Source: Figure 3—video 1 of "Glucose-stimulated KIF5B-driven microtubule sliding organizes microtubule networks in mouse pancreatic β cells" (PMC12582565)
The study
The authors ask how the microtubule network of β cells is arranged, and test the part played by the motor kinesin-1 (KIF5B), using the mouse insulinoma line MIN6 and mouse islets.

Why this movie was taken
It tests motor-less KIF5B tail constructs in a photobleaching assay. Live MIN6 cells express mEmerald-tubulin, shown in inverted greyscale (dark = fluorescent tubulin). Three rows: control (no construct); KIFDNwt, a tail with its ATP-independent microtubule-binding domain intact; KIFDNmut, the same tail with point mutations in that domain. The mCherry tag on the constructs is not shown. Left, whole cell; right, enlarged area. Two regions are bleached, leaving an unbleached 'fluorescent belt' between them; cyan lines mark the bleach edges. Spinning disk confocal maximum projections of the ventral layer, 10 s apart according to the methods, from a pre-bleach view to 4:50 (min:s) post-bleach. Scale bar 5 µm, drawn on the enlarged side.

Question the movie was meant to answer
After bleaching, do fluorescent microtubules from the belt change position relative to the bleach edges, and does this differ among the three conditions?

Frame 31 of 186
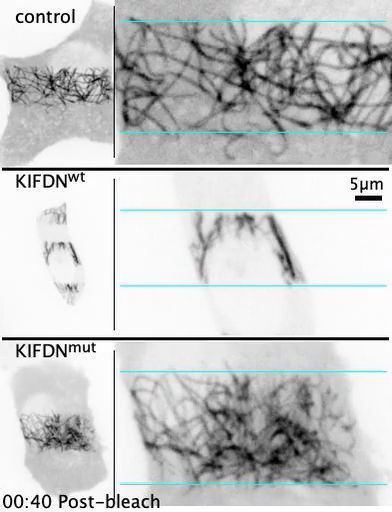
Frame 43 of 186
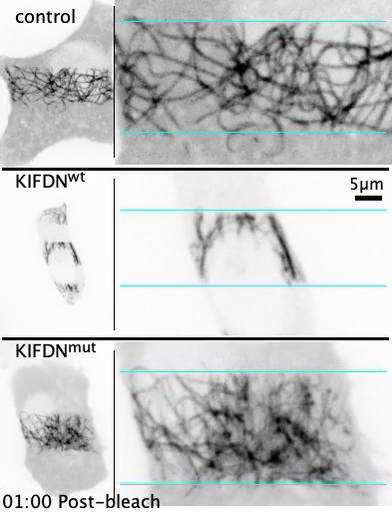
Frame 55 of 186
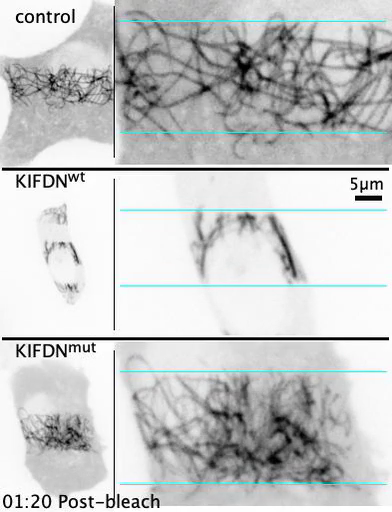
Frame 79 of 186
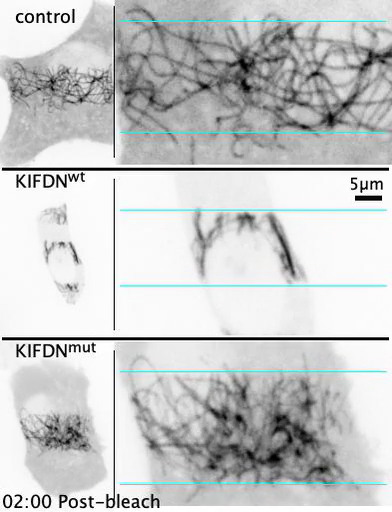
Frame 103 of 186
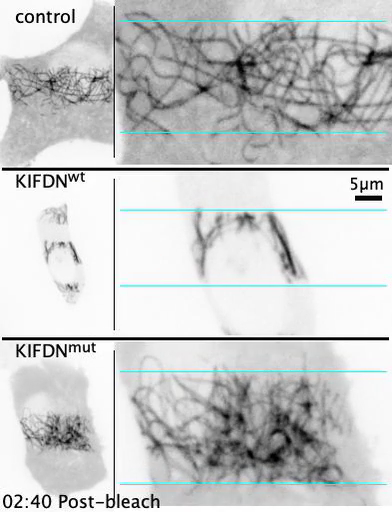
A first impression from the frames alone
Microtubules bend, coil and relax repeatedly with little cumulative export. Seen: control strands tighten into small rings and reopen within about 20 s (2:20-2:40, 3:00-3:20), upper arcs dip and re-emerge, and most marked polymer stays in the belt. Known: unbuffered plus-end-directed sliding would be expected to accumulate displacement. Inference: the network may work as a force-balanced, partly crosslinked elastic mesh in which kinesin-1 mainly bends and repositions segments locally, with opposing motors or elastic recoil resetting them. An edge-crossing score would then understate motor activity. Movement in depth could mimic some reversals.

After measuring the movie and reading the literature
Microtubules wander near the bleach edge without resetting
In five moving beta cells, tracked microtubule pieces showed neither steady drift nor regular springing back over tens of seconds, and although many crossings of the bleach edge are temporary, the cause was not tested and net export did build up in some cells.

The tests that would settle the mechanism (dynein inhibition, ATP depletion, fast volumes, sparse marks) cannot be run on these files. What follows concerns motion, not its cause.

The first reader saw strands bend, coil and relax near the bleach edges with little accumulating outside, and proposed an elastic, force-balanced mesh. The observation is partly right. The movie holds 31 independent images. In the control, signal outside the belt rose from 1.5% to only 4-5% and levelled, in a crop that hides some export. Crossings turn over: gains of 2381 px and losses of 2217 px against a net of 214 px, partly wiggle and noise; a second crop of the same cell gave a net of 49. One arc was seen to withdraw, and an arc, perhaps another, came out later. But 0 of 2 rings tightened and reopened: one persisted for over two minutes and the other seemed to close when a strand crossed it. Nor is export always small: area accumulated clearly in scrambled control and high-glucose cells.

Is motion reset? Optical-flow tracking separated synthetic drift, oscillation and random walk. In 5 of 5 mobile cells exponents were 0.84-1.02, with a small negative one-step correlation and little afterwards. This excludes steady drift and strong regular resetting over tens of seconds. It does not exclude weak or faster resetting: all five one-step values are negative, patch return was two to three times an imperfectly matched random walk, and correlation flattened in three of the five cells while falling steadily in control and high glucose.

Kinesin-1 dependence is unresolved. The 2 depleted cells had more negative one-step correlation than scrambled control but fewer patch returns, and KIFDNmut+motor had an exponent of 1.01 with almost no export. I therefore favour multidirectional pushing with local buckling (about 60%), with an elastic mesh (about 20%) and movement in depth (about 12%) still open.

The paper already says that a minor subset moves, that long cargoes buckle, and that the belt assay sees part of the network; it plots end-point area and unsigned displacements. Kent et al. describe bends that form against transient pins and relax in tens of seconds, driven by dynein. Only the persistence statistics in MIN6 cells are left, from single cells.

A practical warning: this movie's 5 µm bar is probably about 2.5 times mislabelled.

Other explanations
1. Elastic or crosslinked mesh, or opposing motors, resetting segments (about 20% as the main behaviour). For: negative lag-1 in 5 of 5 mobile cells, excess patch return, flattened correlation in 3 of 5, one arc seen to withdraw. Against: no correlation resembling oscillation, exponents 0.84-1.02, no plateau in the control itself. Resetting faster than 10 s is not excluded.
2. Movement out of the thin ventral projection (about 12% as the main cause, and a likely contributor). For: exported arcs are faint and control ridge intensity in the belt falls to 62%. Nothing available excludes it; the still KIFDNwt cell is a different recording and says nothing about focus in the control.
3. Growth and shrinkage of ends (about 5%). Possible for tips; does not easily explain closed arcs crossing the line.
4. Noise and tracking artefact as the whole effect (about 3%). Against: zero gain and loss in KIFDNwt and 3 or fewer px in low glucose by the same measurement. They do inflate gross turnover.

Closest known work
Nearest opened: PMC4790857 (Kent 2016). In LLC-PK1 cells bends form by transport toward transient pinning points and relax; one formed and relaxed in about 25 s with its shape restored. Same: local bending and relaxing with little net displacement. Differs: dynein-dependent, epithelial cells, bleached fiducial marks.
PMC12582565 (source, opened): KIF5B sliding and buckling in MIN6; no persistence statistics seen.
Abstracts only: PMC9730755 (kinesin-1 bending of bundles in vitro) and PMC4739764 (kinesin-1 and cortical dynein in neurons).
PMC2695801 and PMC2042173 (Bicek 2009; Brangwynne 2007), cited by Kent, could not be opened; they may already contain the relevant motion statistics.
Left as new: only displacement statistics in MIN6 FRAP movies, one cell per condition.

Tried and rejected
Automatic apex and lowest-point tracking failed because of panel borders and is not used. Lower-coil hole area depends on threshold. KIFDNwt export ratio is contaminated by another unbleached zone. Gross gain and loss cannot be compared across cells because noise, crop and scale differ. Pixel steps were not converted to speeds because the scale bar is doubtful. Low glucose and KIFDNwt steps (0.45 px) are at the tracking floor. My first-draft statement that depleted cells step back at least as much was withdrawn: patch return says the opposite. The argument from the KIFDNwt cell against focus drift was also withdrawn, as it is a separate recording.

